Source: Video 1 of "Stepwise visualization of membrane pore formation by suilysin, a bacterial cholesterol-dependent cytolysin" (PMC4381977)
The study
The authors use electron microscopy, atomic force microscopy (AFM) and structure fitting to study how suilysin, a toxin of Streptococcus suis, assembles on membranes and makes pores. No cells are filmed: purified recombinant protein is placed on a supported lipid bilayer on mica, in buffer.

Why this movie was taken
It looks at the state before membrane insertion (prepore). The protein is a double-cysteine mutant (Gly52Cys/Ser187Cys) whose disulphide bond is designed to block insertion; no reducing agent is mentioned for this movie. Single panel, tapping-mode AFM at 15°C, about 30 min after protein injection. There is no fluorescent marker: colour reports height (dark low, bright high; full scale 20 nm). Each image is built line by line, 384 pixels per line, 15 s per frame. The field is 2.0 µm wide (printed axis). Playback is about 100 times faster than real time; there is no printed clock, and the last frame supplied is dimmed. The exact lipid mixture is not stated.

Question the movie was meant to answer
What do the locked suilysin assemblies look like on the membrane at this temperature, and how do their positions and shapes compare from frame to frame?

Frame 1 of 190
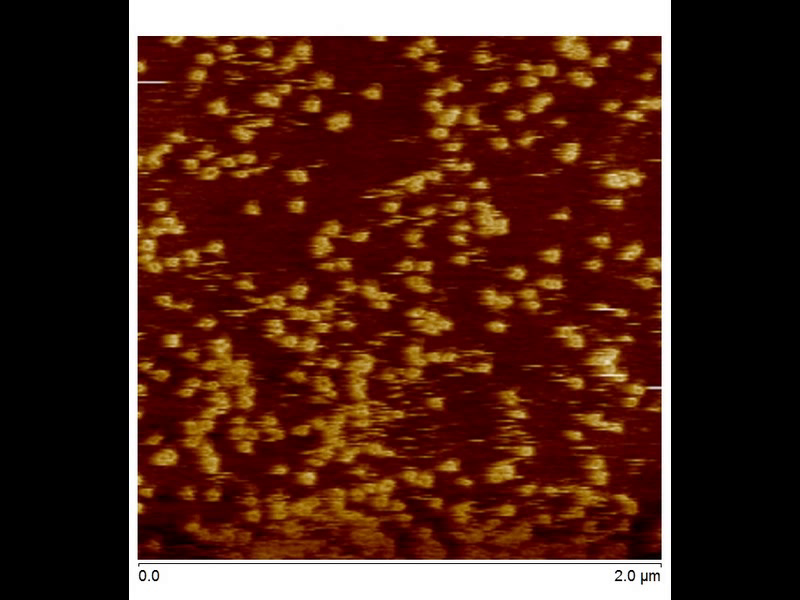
Suilysin is a soluble, four-domain toxin. From work on related cholesterol-dependent cytolysins, domain 4 docks on membrane cholesterol, and the bound monomers diffuse and join side by side into arcs and rings, the prepores. Domain 2 then collapses, and helical bundles in domain 3 unfold into β-hairpins that cross the bilayer. Here the Gly52Cys/Ser187Cys disulphide is designed to block that last step, so the membrane should show what assembly alone produces: how the prepores are shaped, and whether they stay mobile.

About 30 min after injection, suilysin has already bound and oligomerised. Many separate assemblies stand above the flat, low bilayer, and several have a raised rim around a lower centre, as expected for rings or curved arcs. Their apparent width, around 50-60 nm, is probably inflated by the tip, and a low centre alone does not prove a pore, since a prepore can encircle intact lipid. Other assemblies touch in clumps and chains, densest in the lower half of the field.

Some assemblies are imaged as broken dashes along the scan lines, which suggests they shift between successive lines, about 40 ms apart. That would fit loosely held, uninserted prepores, though the tip may be pushing them; later frames can test whether they keep their positions.

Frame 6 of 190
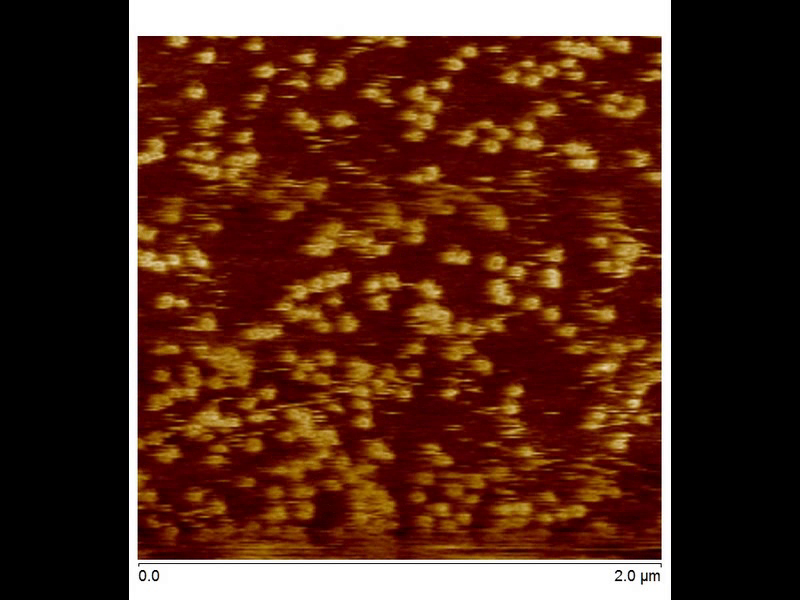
The suilysin assemblies are moving over the bilayer. Most isolated ones no longer sit where they were in frame 1, and the open patches of bilayer have been redrawn. Only about a quarter of the first positions still have an assembly within 20 nm, although that is several times more than chance. Stage drift cannot explain this: the assemblies that stay, such as a compact clump near the middle of the field, show no common shift.

Mobility is expected of locked prepores gripping cholesterol without a β-barrel through the membrane, but it does not prove that state, because inserted oligomers of the related toxin streptolysin O also diffuse (PMC9884259). The wanderers have moved too far to be matched one to one, so I cannot give a speed.

Crowding does not clearly hold assemblies. The outlines of groups change, and a dense patch now lies near the bottom where separate assemblies lay before, so contact looks loose and reversible rather than fused.

I see no sustained drop in height of the kind known to accompany insertion; the dim, blurred bands follow scan lines and suggest poor tip tracking. Tip pushing may still add to the motion.

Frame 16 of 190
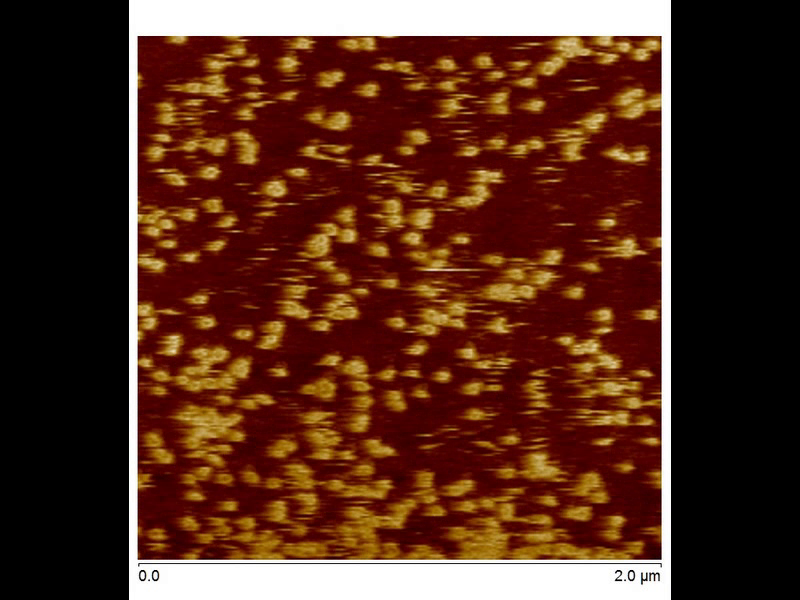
The locked suilysin assemblies keep rearranging, and their groups now look like temporary contacts rather than stages of growth. The compact clump near the middle of the field, which I had used as a nearly fixed reference, first spread into an arch of neighbours and is now a looser group with individual rims resolved. A bent chain beside it has gone, while a crowded patch has built up toward the lower left and bilayer to the right of centre has been cleared. Whole prepores probably diffuse, touch and separate. A few nevertheless hold: one near the left edge, below mid-height, is found at the same place in every scan so far, so something local can keep a prepore where it is.

Several isolated assemblies now show a distinct rim around a lower centre, so at least some keep a ring-like shape while mobile; smaller ones could be arcs or poorly resolved rings. The sharper rims probably reflect better tip tracking, not newly closed rings. The assemblies still stand tall, with no lasting height loss, consistent with the disulphide holding them before insertion, although tip pushing could contribute to the motion.

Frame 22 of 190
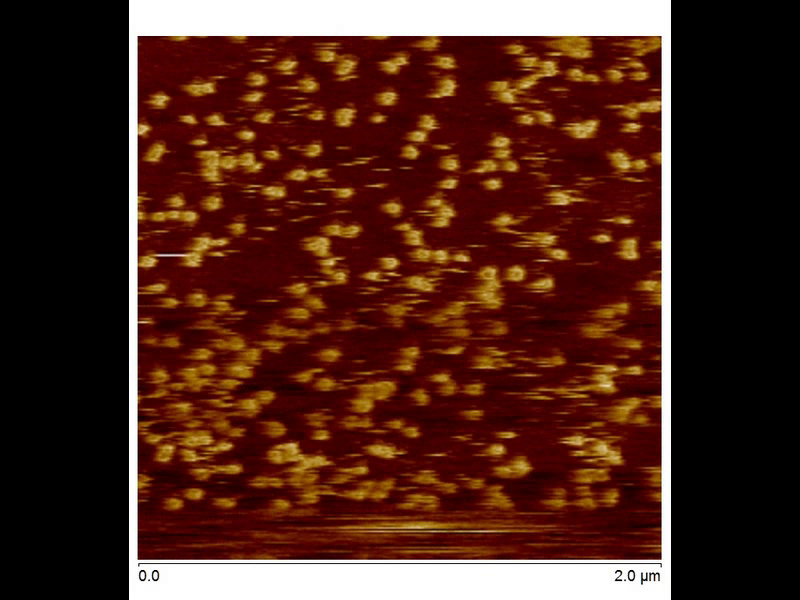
The locked suilysin assemblies do not all move alike: some hold their places in fairly open bilayer while neighbours rearrange, so crowding need not be what slows them. Two assemblies right of centre in the lower half, one above the other, keep nearly the same positions and spacing, with a few others close by. The membrane or mica beneath may pin such prepores, perhaps at a bilayer defect. Accidental insertion is another guess, but they show no distinct height loss. Identity is inferred from position, so replacement by a similar assembly remains possible.

Elsewhere, contacts keep breaking. The crowded lower-left patch has loosened into more separate assemblies, and an arch of individual prepores that formed right of centre in the upper half has already gone, which supports reversible association rather than growth. Several assemblies retain ring-like rims.

The dim lower half follows scan lines and partly recovers further down, and the streaked bottom edge is lost tip tracking; neither indicates collapse or protein loss.

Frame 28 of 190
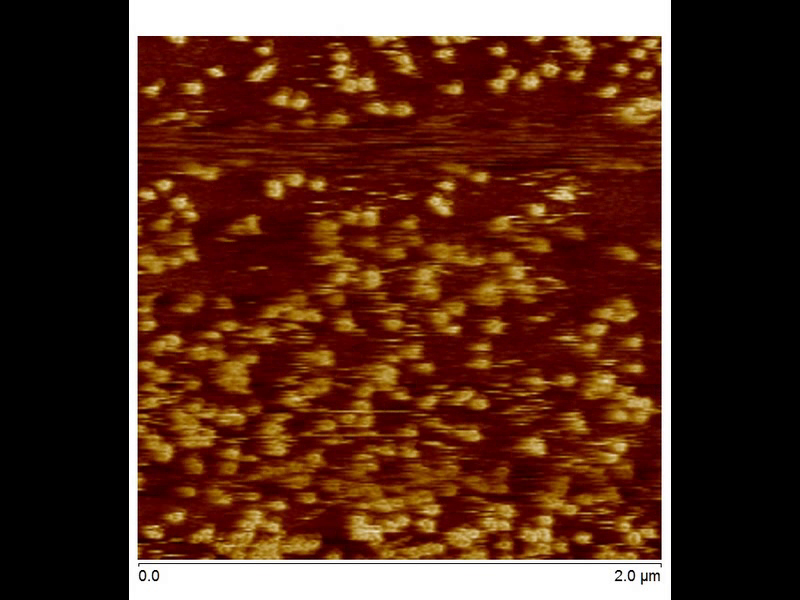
Some groups of locked suilysin assemblies now hold together and in place while single ones keep wandering, so not every contact is as short-lived as my earlier notes suggested. A clump at the top edge, right of centre, and another at the upper right edge keep their positions, and a compact patch that gathered in the lower left is still there. These groups also argue against stage drift. Their members may be trapped by crowding, weak contacts or a local bilayer defect; these images cannot separate the three. The pair I proposed as pinned can no longer be followed with its former spacing, which weakens that example.

Prepores now crowd the bottom, many as separate rims packed side by side, while a patch of bilayer left of centre stays nearly bare. The assemblies were probably redistributed, though new binding is possible and part of this crowd may have been hidden by the earlier lost tracking. The smeared band near the top is again lost tracking, and I see no lasting height loss pointing to insertion.

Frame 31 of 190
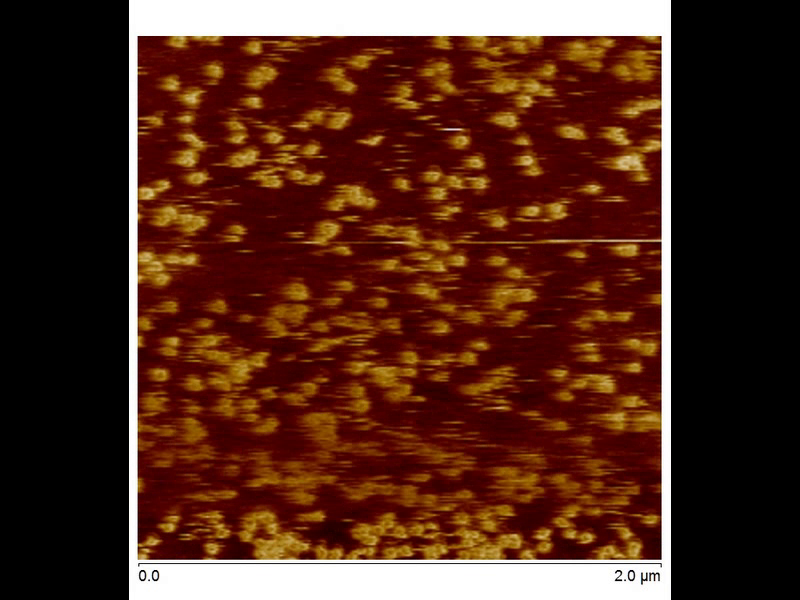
The locked suilysin prepores can pack tightly without merging. Along the bottom, crowded in both frames, many now appear as separate rims around low centres, touching side by side. Each assembly thus seems to keep its own closed or nearly closed outline, although sharper tracking, rather than a structural change, probably reveals it. Crowding there probably also slows them enough to be imaged intact.

Where there is more room, the assemblies stay mobile. Most single ones have changed position, and some between the middle and lower field appear as oblique rows of short dashes, as if an assembly shifted sideways while being scanned; the tip may be dragging it. The formerly smeared upper band now shows many assemblies, supporting lost tracking rather than protein loss. A small group near the right edge persists, but the upper-right clumps have spread and rearranged, so the holding I described there was temporary. The dim band above the crowd follows scan lines and does not show insertion.

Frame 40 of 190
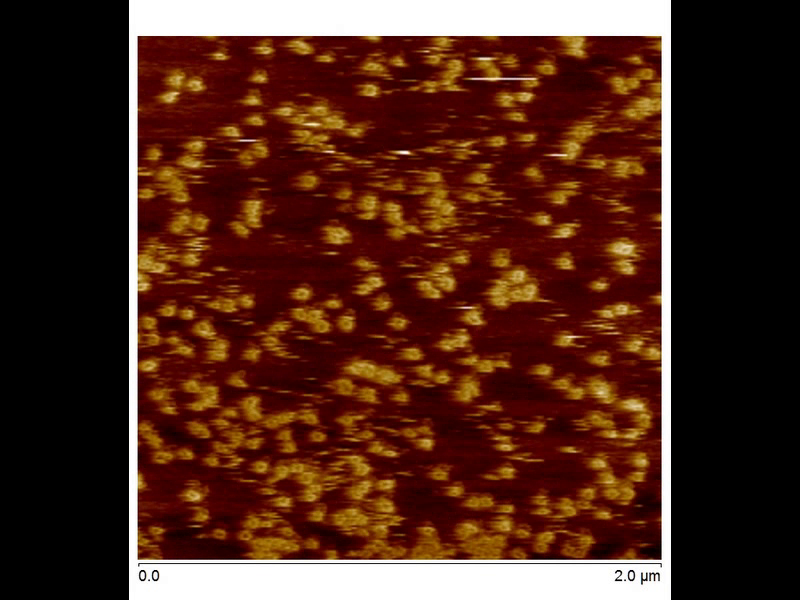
The locked suilysin assemblies remain separate and mobile, but a few sites hold them far longer than the rest. One small group left of centre, just above mid-height, keeps its place with bare bilayer around it, so crowding cannot be what holds it. A membrane defect or contact with the mica is more likely. The clump right of centre at mid-height loosened, then regathered at nearly the same spot, suggesting a sticky or obstructed patch rather than permanent joining.

Elsewhere, neighbours keep regrouping. The packed row along the bottom has broken into uneven patches with gaps, and near the right edge several assemblies now line a loop, which is a chain of prepores and not one giant oligomer. Dashes in the sparse bilayer beside it fit prepores still shifting during scanning, perhaps helped by the tip.

The dim lower band now resolves into tall, separate, often ring-like assemblies, which supports lost tracking and again gives no sign of insertion.

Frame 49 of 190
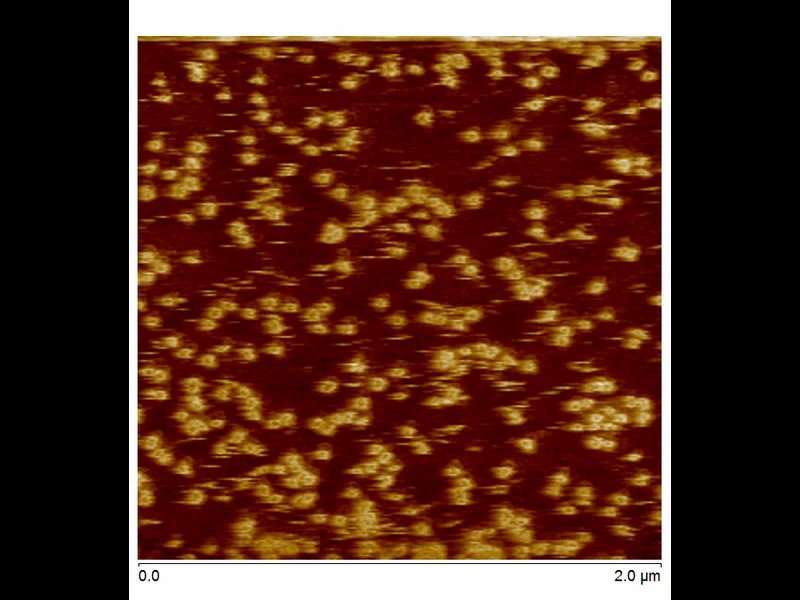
The locked suilysin prepores gather and disperse as intact units, and crowding still does not fuse them. The chain that lined a loop near the right edge is now a compact group of separately resolved rims around low centres, none clearly larger than its neighbours. To its left, prepores that had collected into a dense patch now form an arch, as expected if their contacts are weak enough to slide or break. Their ring-like outlines suggest that each oligomer is held together much more firmly than it is held to other oligomers.

The site left of centre above mid-height still holds its assembly or small group. The clump right of centre loosened and regathered nearby again, now with fewer members. Both support local trapping by the membrane or mica, although I cannot exclude exchange of members.

The lower-left crowd has been redrawn into short chains with open bilayer between them, yet it covers nearly as much membrane as before and the prepores are still tall, so they have been redistributed rather than lost or inserted. Many short dashes persist between them, so diffusion, perhaps helped by the tip, continues. The bright top edge is a scan disturbance, not protein.

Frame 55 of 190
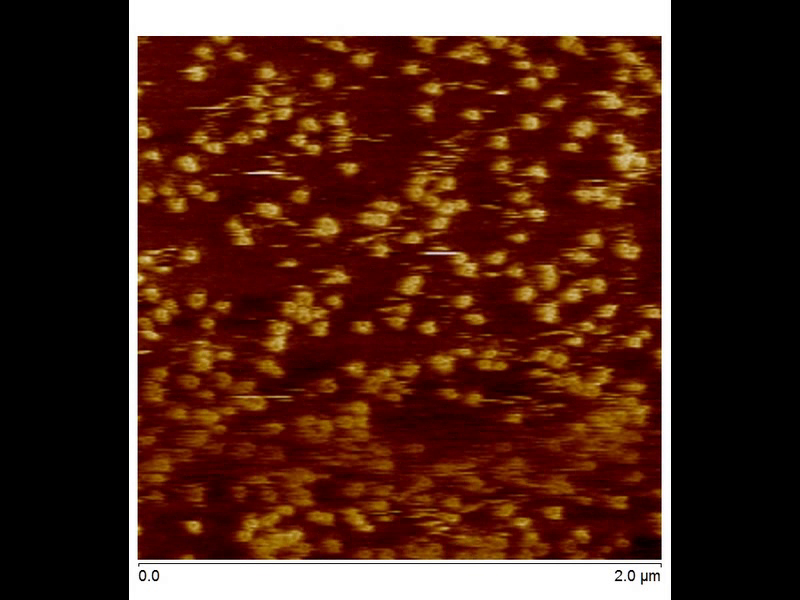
Locked suilysin now shows two behaviours side by side: most prepores keep wandering, while several are held singly or in twos and threes at scattered sites. The site left of centre above mid-height is still occupied, and so is a smaller pair to its left, with nearly the same spacing between them. An isolated ring in the lower field, left of centre, and an assembly near the right edge also stay put with bare bilayer around them. Because the fixed sites keep their relative positions while neighbours move, drift or crowding explains this poorly; bilayer defects or contact with mica are likelier.

Between these sites, contacts keep breaking. The arch right of centre in the lower field has dispersed, except for the assembly at its left end, which stays. The upper-middle arch has regrouped into a hooked cluster of separate rims.

The lower field looks shallower, but this dimming follows scan lines and partly recovers at the bottom, so it is not evidence of the collapse that accompanies insertion.

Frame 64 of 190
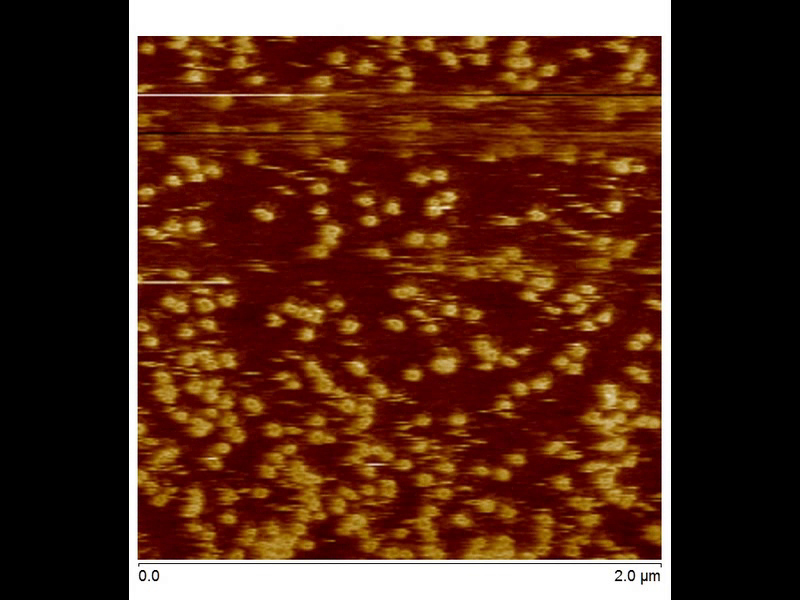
The locked suilysin assemblies stay mobile while a few sites keep holding them, and the held groups can rearrange without leaving. A compact clump left of centre, just below mid-height, opened into a chain and is now an uneven row with some separate rims, still at the same place. Weak, exchangeable contacts at a local trap would explain this, whether the members slid or were replaced. An assembly just right of centre below mid-height also keeps its position, and the site left of centre above mid-height is still occupied, now by a longer cluster. The pair I called fixed to its left has gone, though an assembly just above it remains near its place.

Elsewhere the hooked upper-middle cluster has split into singles and pairs, while prepores have gathered into a column near the right edge, lower down. The formerly dim lower field again shows tall, separate assemblies, confirming lost tracking rather than insertion; the new smeared upper band probably has the same cause.

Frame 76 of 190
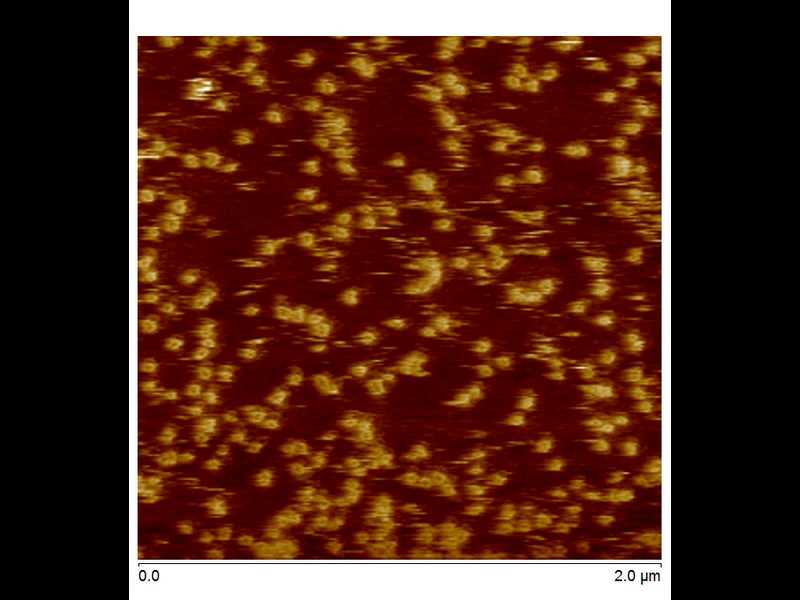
Some of the traps that hold locked suilysin prepores now look leaky, while others keep holding. The broad, tall assembly just right of centre below mid-height, which earlier kept its place, has gone. A compact clump now sits a short way to its left and may be the same material, displaced. By contrast, the site left of centre above mid-height and another near the top edge, right of centre, have stayed occupied throughout, so the traps differ in how long they keep a prepore.

The tight group beside the lost assembly has loosened into three separate rims at nearly the same place. This supports weak contacts between complete oligomers rather than fusion. The uneven row left of centre still occupies its site.

Elsewhere, the column near the right edge has dispersed into singles and small groups. Near the centre, prepores have gathered into a crescent wider than one ring. It is probably a chain of unresolved neighbours, although one large arc cannot be excluded from this image alone.

The formerly smeared upper band shows separate, tall assemblies, again indicating lost tracking rather than insertion.

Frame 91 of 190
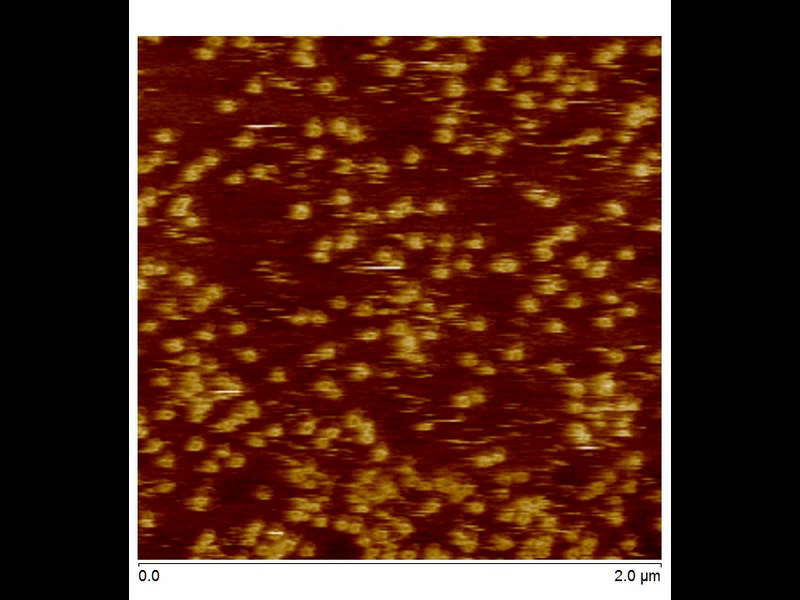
The locked suilysin prepores have settled the crescent question raised in my last note. The central crescent shortened into two lobes, then broke into small assemblies and dispersed, as did the wider curved group to its right. Gradual loss of pieces of ordinary prepore size fits a loose chain of neighbours, not one large arc, whose subunits should hold together much more firmly.

The traps also continue to leak. The row left of centre has shrunk to a pair near its old site. Near the upper left corner, an unusually tall, streaky deposit, perhaps stacked or aggregated protein, stayed put for most of the interval, then faded and vanished; tip removal is possible. By contrast, a small group near the left edge, above mid-height, still holds its place.

Near the lower right edge, prepores have gathered into a broad patch whose outline keeps changing, probably by redistribution. Elsewhere single assemblies stay tall and several ring-like, with no sign of insertion.

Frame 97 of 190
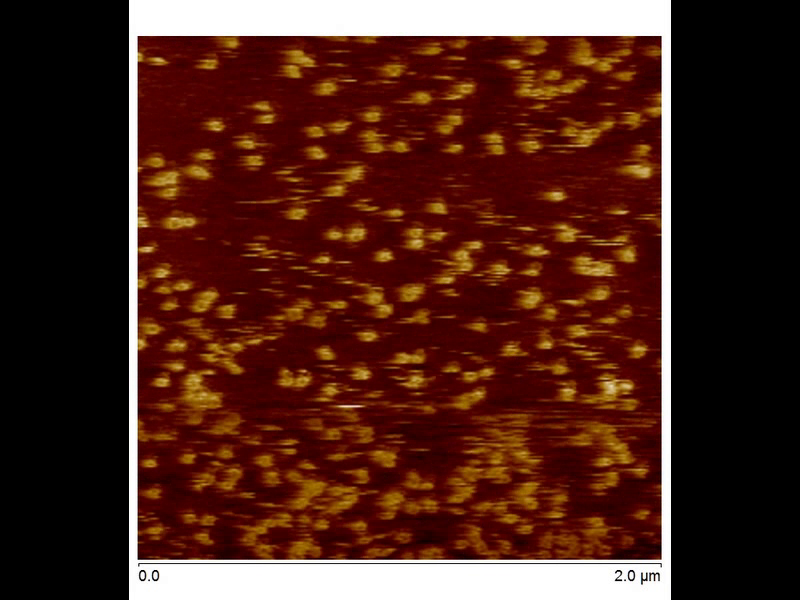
The locked suilysin prepores keep trading neighbours, and within a few scans a crowd can break into whole oligomers and form again nearby. The dense patch along the lower field first opened into separate rims around low centres, and then prepores gathered into a differently shaped patch slightly to its left. The compact central clump shrank in place before dispersing. This again suggests weak contacts between complete prepores, with diffusion probably helped by the tip.

Holding remains uneven. A clump in the lower left keeps its site while its outline changes. The group near the left edge that I called held was drawn into a short chain, then became two touching rings near the old site with a separate cluster above, so its trapping was looser than I implied.

The broad patch near the lower right edge has split, leaving a tall remnant above a fainter curved group. The lower field dims abruptly at one scan line, yet rims persist there, so this is probably a tracking change, not the collapse that accompanies insertion.

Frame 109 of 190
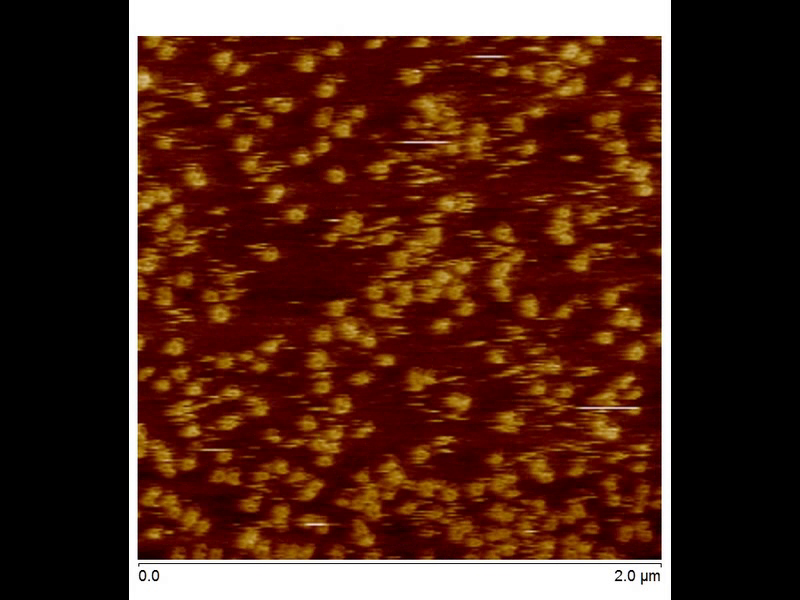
The locked suilysin prepores are still making and losing contacts as whole units, and here one group runs through much of that cycle. In the lower field, left of centre, neighbours drew together into a small arch of touching rims, which then broke into separate assemblies. Near the centre, prepores first lined up in a loose oblique chain and then gathered into a broad, patchy band, leaving bilayer to its left almost bare. Such quick reversals fit weak contacts between complete oligomers moved by diffusion, probably with help from the tip.

Holding at a site does not require fixed partners. The left-edge site stays occupied although its group changes from rings to a column to a loose cluster. The tall remnant near the lower right also persists nearby, while the curved group below it has gone. The lower-left clump has opened into a loop of separate assemblies.

The dimmed lower field again shows separate, taller assemblies, some with rims, supporting a tracking change rather than insertion.

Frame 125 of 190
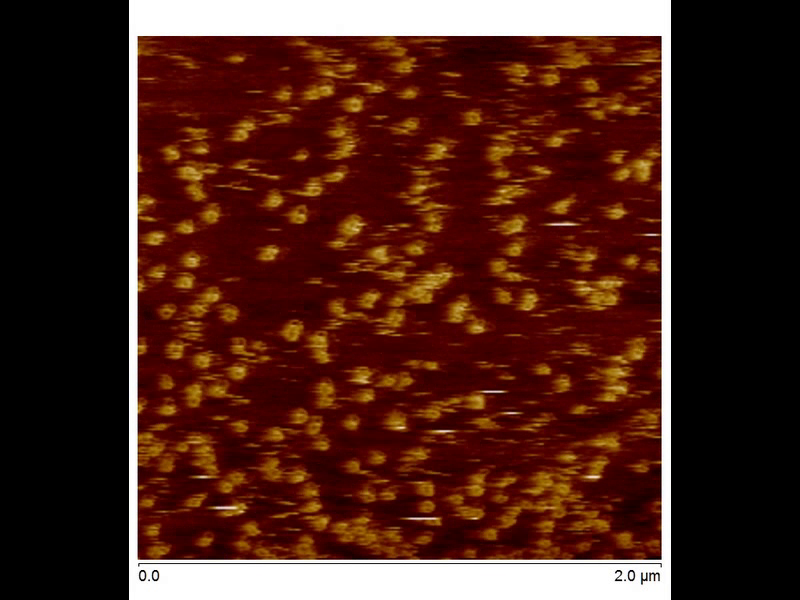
The locked suilysin prepores give their clearest example yet of a stationary few among a mobile majority. Left of centre, above mid-height, a broad assembly and two smaller ones to its left keep nearly the same positions and spacing while almost everything around them changes. All three sit in fairly open bilayer, so crowding cannot hold them. Fixed defects or contact with the mica are likelier. The smaller two lie roughly where I reported a pair lost, so such sites may outlast their occupants and be refilled.

Elsewhere contacts remain temporary. The broad central band contracted into a compact cluster and is now loosening. Prepores along the bottom, right of centre, packed into a dense row that then broke into smaller groups. The left-edge group has mostly dispersed into singles, so that site was leaky too.

Toward the lower left, many separated prepores keep a rim around a low centre and stand tall, as expected if the disulphide blocks collapse but not assembly.

